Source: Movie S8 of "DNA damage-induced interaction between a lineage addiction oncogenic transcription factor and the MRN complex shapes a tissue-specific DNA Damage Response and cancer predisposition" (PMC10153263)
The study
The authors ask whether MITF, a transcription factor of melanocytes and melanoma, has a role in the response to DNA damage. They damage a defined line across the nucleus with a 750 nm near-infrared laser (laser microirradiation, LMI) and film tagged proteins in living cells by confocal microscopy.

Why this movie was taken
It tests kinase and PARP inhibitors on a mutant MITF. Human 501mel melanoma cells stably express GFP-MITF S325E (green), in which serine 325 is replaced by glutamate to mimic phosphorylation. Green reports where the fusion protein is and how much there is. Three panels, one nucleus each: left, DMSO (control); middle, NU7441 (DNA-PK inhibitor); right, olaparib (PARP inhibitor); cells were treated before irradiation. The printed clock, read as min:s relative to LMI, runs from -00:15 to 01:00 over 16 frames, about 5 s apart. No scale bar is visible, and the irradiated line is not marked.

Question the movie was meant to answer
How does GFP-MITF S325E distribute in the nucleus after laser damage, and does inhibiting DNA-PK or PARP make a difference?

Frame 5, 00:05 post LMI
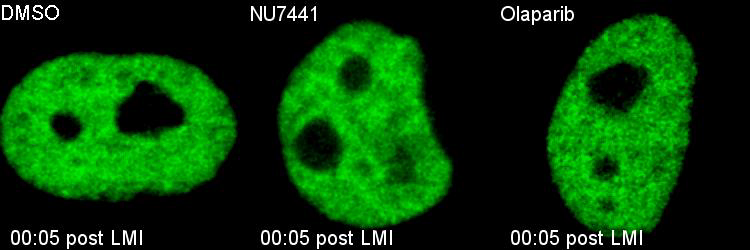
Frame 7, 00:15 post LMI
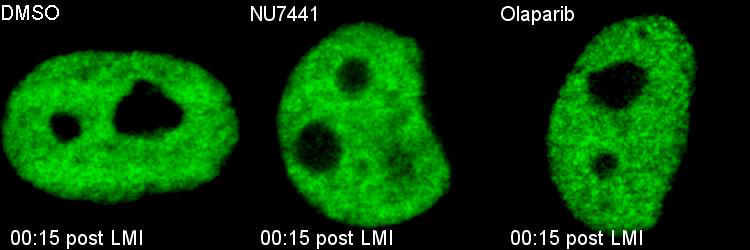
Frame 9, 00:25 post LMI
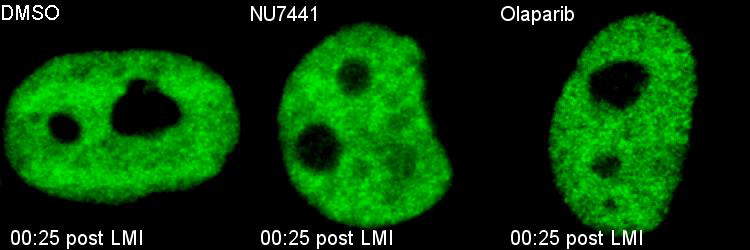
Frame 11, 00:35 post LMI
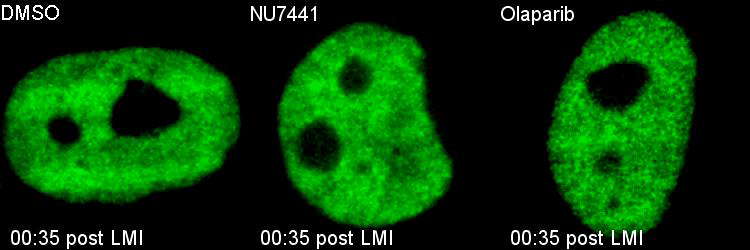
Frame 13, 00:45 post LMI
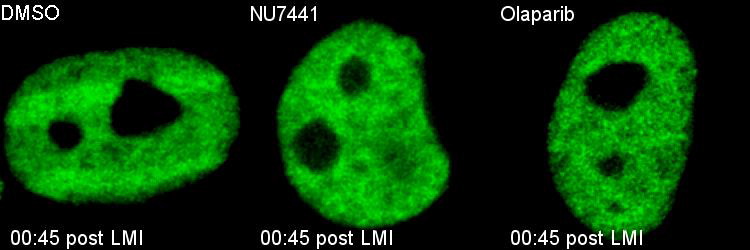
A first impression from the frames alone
A DNA-PK inhibitor seems to suppress recruitment of a mutant that already mimics phosphorylation at S325. Seen: no clear pair of straight bands forms in the NU7441 nucleus in the minute after LMI, while the DMSO nucleus forms two that level off at nearly 40% above their surroundings (notes). Known: DNA-PK phosphorylates many proteins at double-strand breaks. Inference: if the lack of bands is real, DNA-PK activity would be needed at another MITF site, on another protein or on chromatin, or glutamate is an incomplete mimic. Missed or weaker damage, or a poor focal plane, in this single cell explains it equally well, and no marker proves that the nucleus was hit.

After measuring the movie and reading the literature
DNA-PK inhibitor weakens phosphomimetic MITF's damage stripes
In one untreated nucleus a phosphomimetic form of the melanoma protein MITF gathers in two bright stripes within a minute of laser damage and in one DNA-PK-inhibited nucleus it does not, but another untreated nucleus is equally slow, and the paper itself already reports a partial effect of the drug.

MITF S325E carries a glutamate where DNA-PK or ATM would phosphorylate MITF. If phosphorylating S325 were all DNA-PK did for recruitment, the mutant should ignore a DNA-PK inhibitor. The first reader saw that in this movie it seems not to.

What cannot be tested comes first. There is one treated nucleus, no damage marker and one minute of film, and no other movie repeats S325E with NU7441. Cause and mechanism are therefore untested here.

The observation itself holds. In the single DMSO nucleus two bands grow to 1.24-1.39 times the nuclear median; in the single NU7441 nucleus no interior row exceeds 1.06-1.07. Synthetic 10% and 20% bands in the same frames were recovered, so a DMSO-sized band was not overlooked, though one near 5% could be. Saturation, bleaching and repeated frames do not explain it. One nucleolus fades after irradiation while two do not, which may be focus or the laser.

The strongest evidence against reading this as a drug effect is another control. An untreated S325E nucleus in movie S7, measured the same way, also has no band above 1.065 at 25-62 s; it reaches 1.22 only after 150 s. So one of two untreated S325E nuclei forms clear bands within a minute. The paper's Fig 4H likewise shows a late rise for S325E. A minute without bands is within the untreated range.

Other movies support a DNA-PK effect on wild-type MITF, in small numbers: bands are absent in 1 of 1 NU7441 nucleus and present in 3 of 3 with ATM or ATR inhibitors. The DMSO nucleus is shared by S4, S5 and S6.

The paper already reports the finding. It says NU7441 was still effective on S325E but less potent than on wild type, citing this movie. Fig S3E plots control rising to about 1.27 and NU7441 staying near 1.03-1.10 before ending near 1.18. The curves part mainly after the movie's minute, and error bars overlap at several times. The movie's olaparib nucleus shows bands of 1.30 and 1.11, against 'abolished' in the text. Single nuclei should not be used to rank the drugs.

A partial, averaged effect is thus likely (about 65%) on the paper's graph, not on this movie. Whether it means a second DNA-PK target, a chromatin effect, slower MITF loss elsewhere or an imperfect mimic is inference. The nearest outside paper opened, on TRF2, found PARP but little DNA-PK or ATM dependence.

Verdict: real in the pixels for two nuclei, already in the source paper, with only the mechanism open.

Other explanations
1. Ordinary cell-to-cell timing, with no need for a drug effect in this particular nucleus (about 40%). For: 1 of 2 untreated S325E nuclei makes no clear band within a minute. Against: does not account for the later Fig S3E separation.
2. The nucleus was missed or weakly hit (about 20%). For: no marker; power varied from 5 to 12%. Against: a local dip and a nucleolar change start at LMI, but focus can do this: a nucleolus also appears in the S5 KU55933 cell. Not settled.
3. Focus or low contrast hid bands (about 10%). For: one nucleolus fades. Against: two stay crisp, and injected 10-20% bands are recovered.
4. Glutamate is an incomplete phosphomimic (about 30% as mechanism). Against full failure: the paper's S325E exceeds WT late in Fig 4H. Not testable here.
5. Middle and right panels swapped (about 10%). For: the olaparib nucleus has bands and the NU7441 one has none, the reverse of Fig S3E's order. No direct evidence. These three rival accounts of the single nucleus are not mutually exclusive with a real group effect.

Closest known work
PMC10153263 (source, opened): same experiment, movie and result, averaged over cells. What is left: only the unstated reading that DNA-PK acts partly outside S325.
PMC4756852 (nearest other paper opened): NIR laser stripes; TRF2 recruitment needs PARP, while ATM plus DNA-PK inhibition has only a minor effect. Same assay and inhibitor classes; different protein, opposite DNA-PK dependence.
PMC10163350 (not opened, abstract): live gamma-H2AX kinetics, ATM versus DNA-PK; no MITF.
PMC6756118 (not opened, abstract): MITF, TFIIH and UV repair; stripe recruitment not mentioned.

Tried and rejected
Bands at all angles: none in NU7441. Saturation, drift, bleaching and duplicated frames: not the cause. Injected bands: method not blind at 10% or more. Proof of a hit from spacing: faint NU7441 ridges at rows -42 and +30 are about 72 px apart, like the 72-76 px pairs in WT DMSO and VE821, but are about 3 SD, unscaled, and WT NU7441 has similar bumps; rejected as proof. Nucleolar change as proof of a hit: rejected. S7 S325E as a supporting control, which my first version cited by eye: measured, and it counts against a first-minute drug effect.

